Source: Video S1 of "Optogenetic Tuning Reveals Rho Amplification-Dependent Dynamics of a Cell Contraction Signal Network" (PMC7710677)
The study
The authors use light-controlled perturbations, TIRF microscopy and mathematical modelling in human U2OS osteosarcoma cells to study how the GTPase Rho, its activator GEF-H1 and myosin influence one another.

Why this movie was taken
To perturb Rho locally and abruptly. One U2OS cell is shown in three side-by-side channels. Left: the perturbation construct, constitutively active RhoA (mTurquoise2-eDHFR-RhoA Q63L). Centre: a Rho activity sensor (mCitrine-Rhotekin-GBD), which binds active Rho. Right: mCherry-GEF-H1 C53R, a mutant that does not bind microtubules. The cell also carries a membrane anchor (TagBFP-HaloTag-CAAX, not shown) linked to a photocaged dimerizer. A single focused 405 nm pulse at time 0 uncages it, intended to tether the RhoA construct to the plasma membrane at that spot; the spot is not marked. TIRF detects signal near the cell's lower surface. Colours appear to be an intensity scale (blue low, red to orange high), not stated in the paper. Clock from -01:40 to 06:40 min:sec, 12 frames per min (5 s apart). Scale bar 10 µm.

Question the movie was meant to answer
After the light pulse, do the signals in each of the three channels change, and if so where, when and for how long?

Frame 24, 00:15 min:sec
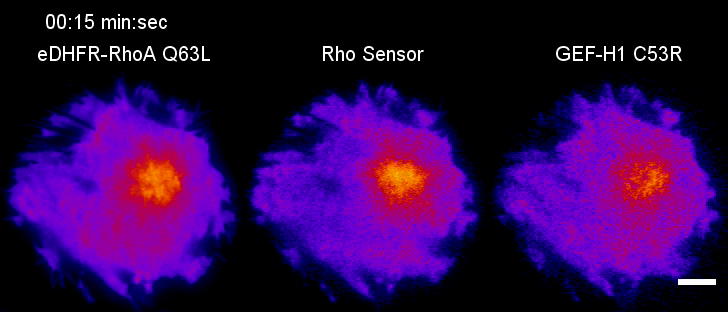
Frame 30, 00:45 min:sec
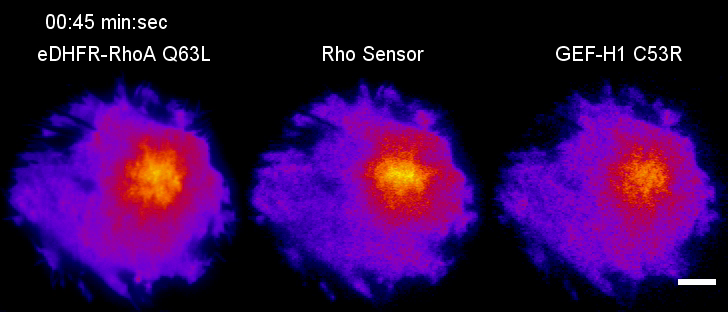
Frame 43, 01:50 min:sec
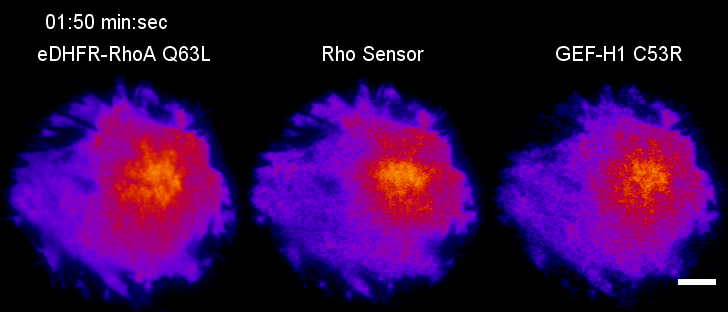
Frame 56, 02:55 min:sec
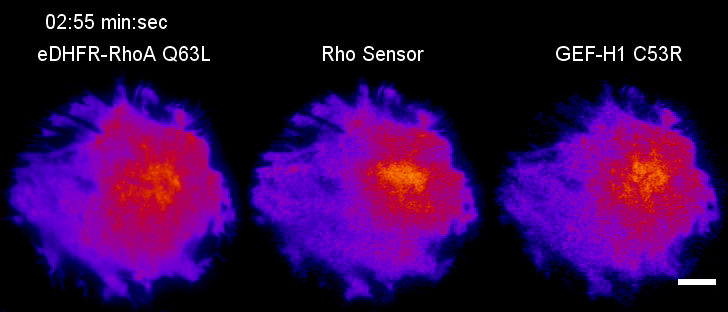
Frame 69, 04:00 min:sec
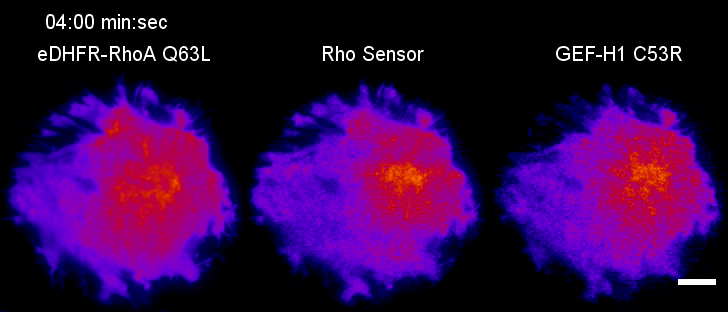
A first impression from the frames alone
GEF-H1 stays at the membrane after the RhoA dose and Rho sensor have fallen. Seen: all three proteins gather at one site. RhoA and the sensor then fade together, while GEF-H1 keeps a clear textured focus and broad halo to the end (compare frames 43, 69 and 101). By the earlier notes, RhoA and the sensor are at half their peak rise by about 02:40, GEF-H1 only by about 06:20. A simple rapid PH-domain interaction with active Rho should track the dose. Inference: GEF-H1 may unbind slowly, bind near saturation, or gain a second hold (oligomers, actin or scaffold, endogenous Rho or membrane lipids). If retained GEF-H1 is active yet the sensor does not rise with it, something limits its output, such as a GAP or myosin-linked inhibition. That would separate activator occupancy from Rho activity. Pre-pulse enrichment, different bleaching and a sensor that competes for or saturates on Rho are ordinary alternatives.

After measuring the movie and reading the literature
Rho activator lingers after its recruiting signal fades
In the one cell filmed, the activator GEF-H1 drawn to a spot of tethered active RhoA faded more slowly, relative to its own peak, than RhoA or the Rho sensor; the paper's averaged graph already shows this in one of five comparable groups of cells, and the cause is untested.

The decisive tests, recovery after bleaching and release of the tether, cannot be done on a movie, and one test I could run left every explanation incomplete. What is seen comes from one cell and one pulse.

Active RhoA was tethered to a patch of membrane and GEF-H1 followed it there. RhoA and the Rho sensor peaked near 40 s and kept 35% and 26% of their rise at the end; GEF-H1 peaked near 60 s and kept 53%. Relative to surrounding membrane the remaining excess was 5%, 13% and 28%, and the order survived a second colour inversion, a bootstrap and removal of bright edge patches. Limits matter. GEF-H1 never exceeds RhoA in percent, does not separate from the sensor against the adjacent ring, and clears the largest placebo value only narrowly. It is a broad plateau, not a persistent spot.

Why does it linger? GEF-H1 is drained from the far lobe and early on responds less steeply to RhoA at the centre than outside, as a saturated or supply-limited binder would. Saturation with a lag fits best of five models over nine distances. But it misses by twice the assumed noise, underpredicts the late centre, and gives a lag of 71 s against 16 s from the disc alone. A constant retained fraction fits the disc nearly as well. Instantaneous dependence on RhoA is excluded in this cell; slow unbinding is not. No channel here tests myosin, GAPs or GEF activity.

The paper's averages decide how far to generalise. Figure 1E plots the same slow fall in one cohort. Full-length GEF-H1 does not outlast RhoA in the control-sensor cohort or in the Q63L, wild-type and F30L cohorts of Figure S1A: one of five. It outlasts the sensor in three of four, but sensor drift confounds that. The PH domain alone leaves quickly, which argues against an mCherry artefact and leaves room for a contribution from other domains. The authors say GEF-H1 should closely follow Rho and, in the passages read, do not discuss the difference.

The wider idea that GEF-H1 can occupy membrane while Rho activity falls is already shown with tethered GEF-H1 in Video S2 and Figure 2D. The later ROCK1 paper, which I opened, calls GEF-H1 and sensor dynamics identical in spontaneous pulses.

Verdict: a real, modest effect in this cell, already plotted, not general across the published cohorts, and of unsettled cause.

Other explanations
1. Slow unbinding or a second hold outside the PH domain (about 25%). For: instantaneous models fail across space and lag fits of 50-71 s appear; the mCherry PH domain alone falls from ~19% to about -3% while full-length in Fig 1E left keeps ~10 of ~22% (by eye); the authors' equation removes GEF-H1 only through myosin. Against: full-length in control-sensor cells falls ~13% to about -2%; S1A cohorts show no clear excess over RhoA; the explicit slow-pool fit is worse (4.40), with the convergence caveat.
2. Endogenous Rho kept active by retained GEF-H1 (about 10%). For: sensor local excess 0.13 v RhoA 0.05. Against: 0.17 v 0.13 without hotspots, 0.28 v 0.28 remote.
3. Bleaching, TIRF contact or pre-pulse enrichment as the whole cause (about 10%). For: late GEF-H1 gain correlates with the pre-pulse pattern (r=0.56); broad late focus; control-sensor drift. Against: higher correlation with the peak map (0.69); mCherry-PH with T19N stays flat at about -4.5%.
4. Other or mixed causes (about 10%). Myosin or GAP restraint of retained GEF-H1 is untested: no myosin or GEF-activity channel.

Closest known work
Nearest, opened: PMC7710677 (source), same experiment, slow fall plotted in Fig 1E, not discussed. Left as new: only the single-cell spatial comparison here (GEF-H1 not a single-valued function of local RhoA), cause unknown.
PMC13646499 (opened): GEF-H1 C53R and Rho sensor dynamics called 'identical' in spontaneous pulses, citing Graessl 2017; endogenous Rho, not a tethered dose.
PMC11966648 (opened): GEF taken as quasi-steady relative to myosin; a lag near 70 s would strain that, one near 16 s need not.
PMC5988292, PMC4156082 (openings only): Lbc-family PH domains bind activated RhoA; structural, no retention kinetics.
PMC9206115 (opening only): Rho/Ect2/RGA-3/4 circuit; different GEF.
PMC9700851 (opening only): RH-RhoGEF-Gα13 lifetimes; different partner.
Graessl 2017 could not be opened (the id was a guess).

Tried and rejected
Bleaching as cause of GEF-H1 retention: wrong direction. Nonlinear colour map: hue-only inversion agrees. Edge hotspots: removal narrows but keeps the gap. Instantaneous linear or saturating dependence on RhoA or sensor: fails across space. Model selection check: on synthetic saturation-plus-lag and slow-pool data the true model had the lowest rms each time, but for slow-pool data by a modest margin (1.23 v 1.62 and 1.67). No model reached noise on the real data, so none is accepted. Rising limb before ~20 s: rejected because of the flash dip. My first report's short-lag account from the disc alone did not survive as a unique answer. Video S2: not a repeat; the lower-left LARG sensor panel was not measured properly at the automatic position. Nine literature searches gave no direct match; titles and abstracts only.

